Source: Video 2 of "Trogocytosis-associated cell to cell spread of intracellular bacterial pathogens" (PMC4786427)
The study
The authors infect cultured macrophages and other cells with Francisella tularensis, a bacterium that grows inside host cells, and use live imaging, flow cytometry and mouse infections to ask how new host cells become infected.

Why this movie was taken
It is one of two live recordings, from separate experiments, of infected J774A.1 mouse macrophage-like cells. The cells were given GFP-expressing F. tularensis (live vaccine strain, multiplicity of infection 500) in a synchronised infection, then kept in medium with gentamicin, an antibiotic used to kill bacteria outside cells. Bacteria are green; the bright-field image of the cells is shown in red. Single panel, 40x objective, one image every 5 min. The printed clock is hours:minutes after inoculation and runs from 21:25 to 23:45. No scale bar is given.

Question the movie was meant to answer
Where are the bacteria over time, and how do infected and uninfected macrophages move and behave?

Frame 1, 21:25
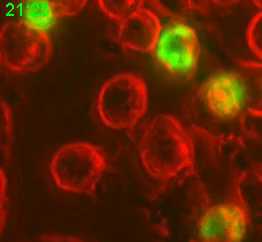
J774A.1 macrophages are adherent phagocytes that sample their surroundings by ruffling, extending processes and engulfing particles. Work elsewhere shows that *Francisella tularensis* survives this uptake by escaping the phagosome and multiplying in the cytosol, eventually killing its host. Gentamicin enters mammalian cells poorly, so it should spare cytosolic bacteria while killing most that are released. This makes the experiment a test of how bacteria could reach a new host: by a brief extracellular passage, by uptake of debris from dying cells, or directly between touching cells.

At 21:25 the infection is advanced but very uneven. Four macrophages carry heavy GFP loads, while most neighbours, including the three rounded cells in the middle, show no detectable GFP, although a few dim bacteria could be missed. Because the inoculation was synchronised, the packed cells probably reflect many hours of replication from a few founders. In the brightest host, bacteria crowd around a darker area that is probably the nucleus, as expected for cytosolic growth, though individual bacteria are not resolved. This host already lies against a GFP-negative macrophage, and thin processes extend from several cells, so contact is possible. No distinct bacteria are visible between cells. A single frame cannot show which cells are motile or dying.

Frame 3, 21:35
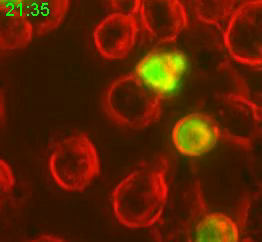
The infected macrophages are still motile, so heavy cytosolic loads have not disabled their cytoskeleton, and their movement keeps changing which cells touch. The second heavily loaded host comes up against the brightest one by 21:30, then separates by 21:35, moving about a cell diameter per 5 min. The brightest host holds its position at first, then leaves its original GFP-negative partner and presses against the central GFP-negative macrophage. It also becomes compact and lobed, probably through actomyosin contraction during crawling, although early death or a change in focus could look similar.

GFP-negative macrophages move too: one below the central cell rounds up and then spreads again further away, so motility is not peculiar to infection. The first contact ends with no detectable GFP in the partner, so brief touching did not visibly transfer bacteria. At the new contact, GFP stays with the donor, and overlap alone would not prove uptake.

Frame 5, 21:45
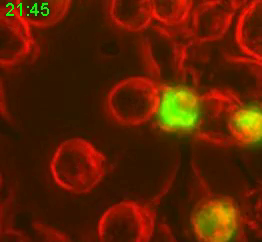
The brightest host keeps crawling while still touching the central GFP-negative macrophage, sliding along its margin rather than being engulfed or fusing with it. By 21:45 its lobes have gone and bacteria form a dense crescent around a GFP-poor region, probably the nucleus. That reversible change in shape fits active cytoskeletal remodelling better than the early death considered before, though it does not exclude later death. The central macrophage remains free of detectable GFP after at least 10 min of contact, so touching alone has not visibly transferred bacteria.

A GFP-negative macrophage above also meets this host at 21:40 but no longer lies there as a rounded cell at 21:45. Long processes now run near the host, and a spread GFP-negative cell lies between it and another heavily loaded cell. That cell may be the second host after a rapid move, or a newcomer; 5-min sampling leaves its identity uncertain, so its brighter GFP cannot be read as bacterial growth or transfer.

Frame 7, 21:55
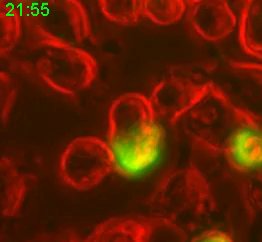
The contact between the brightest host and the central GFP-negative macrophage has become intimate: the two bodies overlap by 21:50. By 21:55 the once-round central macrophage is stretched toward the host, its outline running into the GFP-rich area with no resolved border between them. Such stretching suggests that the cells adhere and pull on each other, or that the macrophage is spreading over its neighbour.

GFP now reaches the lower part of this shared outline, but its upper part remains dark. Bacteria may be entering there, yet a host lying over or under the macrophage would look the same. Partial engulfment, or trogocytosis (biting off membrane and cytoplasm, known between other immune cells), is possible; a separated recipient that kept GFP would be the test.

The host's bacteria also shift from a crescent to a broader, patchier distribution, probably as it changes shape. The host now touches a second GFP-negative macrophage, which shows no detectable GFP.

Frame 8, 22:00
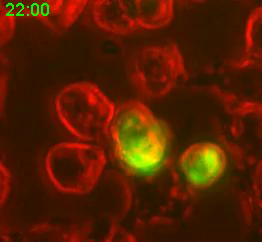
The brightest host and the central macrophage now look like one body: a single oval outline occupies almost the place of the joined pair, and GFP reaches the upper part that was dark at 21:55. If the central macrophage is still inside this outline, bacteria may be entering it across the close contact. The host could equally have spread or shifted beneath it, giving the same overlap without transfer.

Identity is the main difficulty. A GFP-negative macrophage now lies beside the oval, and another cell has left its place above and to the left. The simplest reading is that this cell crawled down about one diameter, but the newcomer could be the central macrophage, detached without detectable GFP. That would argue against transfer, so recipient status remains unproven.

The host on the right, probably the same cell as before, has moved closer as a compact, rounded cell with its GFP inside a clear margin. The spread GFP-negative cell between the hosts has withdrawn, opening a gap with no visible released bacteria.

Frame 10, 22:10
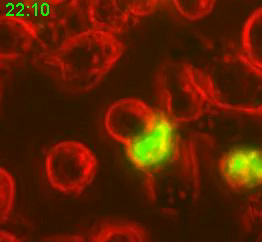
The central macrophage probably never took in the host's bacteria at 22:00. A GFP-dark body emerges from the oval by 22:05 and is a smooth, round lobe by 22:10, while the GFP draws back into a compact crescent on the other side. The GFP that reached the upper part therefore most likely came from the host spreading over or under its partner, so the 22:00 impression of one body now looks like overlap. The pair is still joined, with GFP along the seam, so a small transfer could be hidden there. A large bleb or bacteria-free lobe of the host is a less likely alternative.

The GFP-negative neighbour that had pressed against the oval probably crawled away, while another meets the host's far side at 22:10, showing no clear GFP. The host's brighter GFP fits packing as it contracts, since 5 min is too short for much growth. The second host moves away and becomes two-lobed, so heavily infected cells stay motile.

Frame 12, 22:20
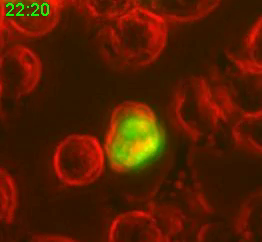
By 22:20 bacteria occupy most of the area where the host's crescent and the dark lobe lay side by side, leaving only a GFP-poor rim along the upper edge. The change is abrupt: at 22:15 the crescent still curves around a dark lobe, and 5 min later one rounded outline replaces both. The GFP also becomes broader by about a third, patchier and less intense, which fits the same bacteria being redistributed rather than multiplying.

If the lobe is the central macrophage, it may have received bacteria or engulfed part of the host, but the host could again be spreading over or under it, as at 22:00. A single host with a retractable, bacteria-free lobe remains a less likely alternative. Only a separated, GFP-positive recipient would settle this.

The left-hand GFP-negative macrophage rounds up against the body without detectable GFP, while the neighbour on the far side separates, also GFP-negative. The second host has left the field by 22:15.

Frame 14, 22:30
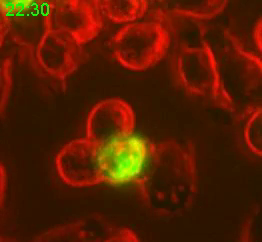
The GFP-dark lobe is probably a separate macrophage, the central one, and it has no detectable GFP after its latest overlap with the host. By 22:25 it emerges as a nearly complete round outline, about as large as the GFP-negative macrophage on the left, while the bacteria draw back into a compact crescent. This favours overlap, rather than transfer, at 22:20. A few bacteria could still be hidden at the seam, where the cells remain joined.

By 22:30 the host has rounded up and its bacteria form a patchier mass. Such repeated reshaping fits active contractility, although rounding before death could look similar. The host now wedges against both round macrophages, hiding the left one's near edge, and also meets a thinly spread, GFP-negative cell on its far side. Several potential recipients are therefore in contact at once, but none shows clear GFP away from the host.

Another GFP-bearing host comes in at the upper left edge of the field at 22:30, so the tracked host is not the only possible donor nearby.

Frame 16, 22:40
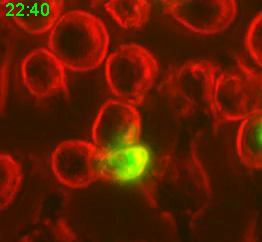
The central macrophage now shows its strongest sign yet of having received bacteria from the host. At 22:35 only a dim glow reaches its base. By 22:40 the host is compact with a distinct upper edge, yet a GFP tongue lies beyond that edge, inside the macrophage's outline and along one side. Earlier GFP came and went as the whole host overlapped this cell; this signal is local and lies outside the main host body. Trogocytosis of a bacteria-containing piece of host would explain it, but a host protrusion over or under the macrophage remains possible, because the GFP is still continuous with the donor. Separation with retained GFP is the test.

The left macrophage rounds up while a ruffled bridge, faintly GFP-positive, joins it to the host, so adhesion and pulling probably persist there too. A GFP-negative macrophage crawls down to touch the central one, which could extend the contact chain. GFP also appears in a rounded cell at the field's edge, perhaps a host whose bacteria were previously out of view.

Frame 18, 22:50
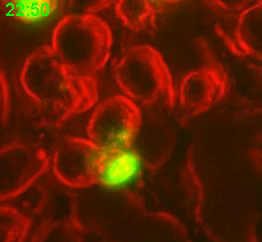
The central macrophage has probably taken in bacteria: its GFP patch persists while the main host body draws away. At 22:45 the patch stays in the macrophage's lower part as its upper neighbour briefly pulls off. By 22:50 the patch breaks into small, patchy spots, separated from the bright host by a dim, ruffled zone. Earlier GFP vanished each time the host withdrew, so this persistence favours transfer, perhaps by trogocytosis, over simple overlap. The ruffled zone still carries faint GFP, however, so a retained host process remains possible; complete separation is still needed.

The host becomes a dense oval with no visible GFP-poor nuclear region, though its brightest area hardly changes. Its bacteria probably lie over the nucleus, although dying or a focus change could contribute. Faint GFP also persists in the ruffled bridge to the left macrophage, making it a possible second recipient.

Elsewhere, the heavily infected host at the upper left edge, seen at 22:30 and 22:35, is back. A weak GFP spot also appears at 22:50 in an upper-left macrophage, where it meets a ruffled neighbour. It had none at 22:40–22:45 and has not touched the tracked host, so any bacteria came from elsewhere, though autofluorescent debris is possible.

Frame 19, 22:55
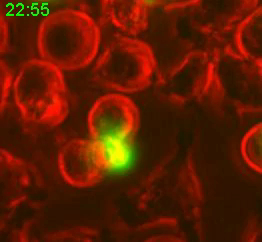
The host and its two partners have pulled back together, so the separation that seemed to be starting at 22:50 was not completed. The dim ruffled zone is gone, and bacteria now run without a break from the host into the lower part of the central macrophage. Contraction of a shared bridge or adhesion could reel the cells in like this, though active crawling by the host would do the same.

The central macrophage still shows GFP, now reaching further inside its outline, but as a diffuse haze rather than spots. This keeps transfer possible without strengthening it: glow from the bright host or a host process beneath the cell could contribute. The left macrophage also carries only a faint signal on its host-facing side.

The upper neighbour has drawn off the central macrophage without detectable GFP. A GFP-bearing cell comes partly into view again at the right edge, where one was seen at 22:40; its weak signal here probably reflects how little of it is in the field. The upper-left macrophage keeps its weak spot.

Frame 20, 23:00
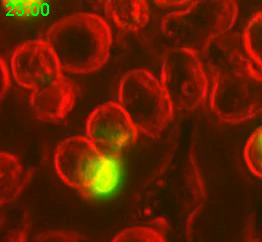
The central macrophage has again kept GFP while the host pulls away, which makes real transfer more likely than the cautious 22:55 reading allowed. The dense host moves down along the left macrophage, and the central cell's base is now separated from it by a dim zone. Yet the central cell still holds a diffuse patch and a small, brighter spot near its lower edge. Glow from the host should have faded with distance, so this signal probably comes from bacteria in or on the macrophage, as trogocytosis would leave. Faint signal in the dim zone means a retained host process is not excluded.

The host stays pressed to the left macrophage, whose host-facing side carries a haze reaching further inward than the glow on the host's free side. That suggests overlap or a second transfer, but the GFP is continuous with the donor.

A GFP-negative macrophage now lies against the central one, so a possible recipient is already touching a further cell.

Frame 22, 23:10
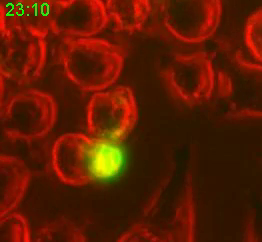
The central macrophage now carries GFP on the side away from the host, the best evidence yet that it holds bacteria of its own. By 23:05 a faint patch appears near its far margin, and at 23:10 this persists beyond a largely dark interior while a brighter spot stays at its base. Glow from the host should fade steadily with distance, so the far patch probably reports a few bacteria, carried there as the macrophage ruffles and elongates. Trogocytosis remains a plausible route, but the base still meets the host, and a thin host process or autofluorescent debris could contribute.

The host stays compact and wedged between its two partners. The left macrophage's haze shrinks back toward the seam, which favours overlap or glow at 23:00 over a second transfer. The macrophage above shifts around the central cell and shows no detectable GFP, so this contact has not visibly passed bacteria onward.

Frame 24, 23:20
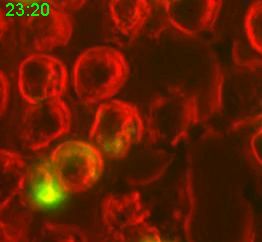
The central macrophage has now passed the separation test: the bright host has gone and GFP stays behind, so it very probably received bacteria during contact. At 23:15 the host is still wedged between its partners, with GFP continuous into the central cell's base. By 23:20 it lies beyond the left macrophage, more than a cell diameter away, yet the central cell keeps patchy GFP near its base and along one side. Glow or overlap cannot easily explain that. Trogocytosis fits well, though a detached host fragment on its surface, or GFP in debris without live bacteria, remains possible.

The left macrophage also now shows a GFP arc, strongest on the side the host has left. Its haze had shrunk to about the level of ordinary glow by 23:05–23:10, so any bacteria there probably arrived after that, as the host crossed this cell. The host crawled over or under it about one and a half cell diameters in 5 min, its fastest move so far, and still touches it; such speed leaves identities less certain. The host's densest GFP area also halves, from packing, loss to neighbours or a change in focus. The upper neighbour remains GFP-negative.

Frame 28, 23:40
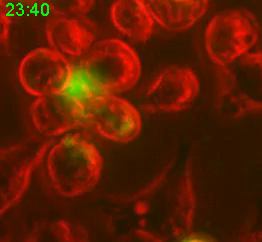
The left macrophage now passes the separation test as well, so two neighbours have probably received bacteria from one host. The host swings back between both partners at 23:25, crosses to the left cell's upper side by 23:30, then leaves it. At 23:35 and 23:40 that macrophage stands clear of the host, yet keeps a discrete GFP spot at its upper edge and a fainter streak inside, while its far side stays dark. It probably acquired these after 23:10, when its haze still matched glow.

The central macrophage also keeps internal GFP while detached at 23:30, and at 23:40 holds a patch on its side away from the host, although it touches the host again. Trogocytosis fits both cells, but attached host fragments remain possible, and rapid movement limits certainty about identities.

Other contacts leave nothing. At 23:30 the host covers a third neighbour, above the left cell, so that GFP fills its outline; by 23:35 that cell is fully dark. The upper neighbour is overlapped at 23:35 and largely dark by 23:40. The upper-left macrophage already held weak spots before the host reached it at 23:40.

The host stays motile but turns hazy: its dense core is gone at 23:30, partly back at 23:40. Lifting out of focus or spreading explains a reversible change better than lysis.

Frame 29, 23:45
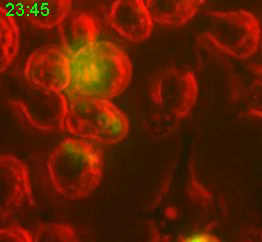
The host has probably slid over or under the upper neighbour, its bacteria now forming a broad, dimmer haze across most of that cell. GFP also extends past the neighbour's upper-left edge, which favours overlap with a spread, defocused host over complete engulfment. The haze resembles that at 23:30–23:35, from which the host partly recovered, but breakdown cannot be excluded. With no later separation to check, this cell's status stays open.

The two probable recipients strengthen the case for transfer. The central macrophage keeps its patch on the side away from the host, and the left macrophage, well clear of the host, keeps a streak inside its upper margin, so neither signal follows the donor. The lower-left cell of the cluster is dark, so contact leaves detectable bacteria only sometimes. Glow now blurs the weak older spots in the upper-left macrophage.

Both recipients first showed GFP while the donor still looked intact and motile, so its lysis was probably not required. Uptake of a piece of living host fits best and could shield bacteria from gentamicin. Other work found transferred bacteria in double-membrane vesicles partly made of donor membrane, and treats trogocytosis as correlated with transfer rather than its cause (PMC6499538). This movie cannot show the membrane step, viability or replication.

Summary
Macrophages crawl, touch and sample one another, and *Francisella* multiplying inside them can exploit that contact. At 21:25 a few hosts are packed with bacteria while most neighbours lack detectable GFP. The brightest host crawls to the central macrophage by 21:35, and for about an hour the two repeatedly overlap and part without visible transfer: GFP spreads across the pair at 22:00 and 22:20, then draws back with the host. At 22:40 a local GFP tongue lies inside the central cell's outline. GFP persists there as the host pulls away at 23:00 and after they separate at 23:20. The left macrophage, joined to the host by a ruffled bridge at 22:40, shows only glow by 23:10 but keeps GFP when clear of the host at 23:35–23:40. A neighbour fully overlapped at 23:30 is dark again at 23:35. At 23:45 both probable recipients hold patches, while the host, hazy since 23:30, lies over an upper neighbour. The host looked intact and motile when both first showed GFP, which fits uptake of a piece of living donor, known from other work (PMC6499538), better than release by lysis.

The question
Partly answered. Detectable bacteria stay mostly within cells. Infected and GFP-negative macrophages both crawl, ruffle and change partners, so heavy infection does not stop movement (21:25–21:35, 23:20–23:40). Bacteria probably pass from one host to two neighbours during contact: the tongue at 22:40, retained GFP at 23:00 and 23:20, and patches in both cells at 23:40–23:45 show this best. The study's other recording agrees: two macrophages keep GFP for over an hour after a bright host leaves them. Many contacts leave no detectable GFP. An upper-left macrophage also carries weak spots from 22:50, before meeting this host, so other sources exist. Overlap, attached host fragments and 5-min gaps in tracking identity limit certainty. The movie cannot show membrane exchange, bacterial viability or replication in recipients, or how often transfer happens in the population.

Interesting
1. Contact alone is not enough. The central cell gained lasting GFP only after about an hour of repeated contact, while briefer partners stayed dark, even one covered by the host at 23:30. Transfer may need firm adhesion or a receptive partner. Moderately sure of the pattern, not the cause. Test: measure contact time against transfer in many labelled pairs, with adhesion or actin inhibitors.

2. The host repeatedly returned to the same partners (22:55, 23:25), and a ruffled bridge joined it to the left cell (22:40–22:50). Tethers could reel cells together, although crowding could do the same. Low confidence. Test: membrane and actin labels with faster three-dimensional imaging.

3. Recipient GFP is a small patch that changes position, unlike the broad load in hosts. It may be bacteria in a vacuole partly made of donor membrane, as found after transfer between macrophages (PMC6499538), or a few bacteria already in the cytosol. Low confidence. Test: donor membrane dye, LAMP1 and galectin markers, then sorting recipients and following bacterial growth.

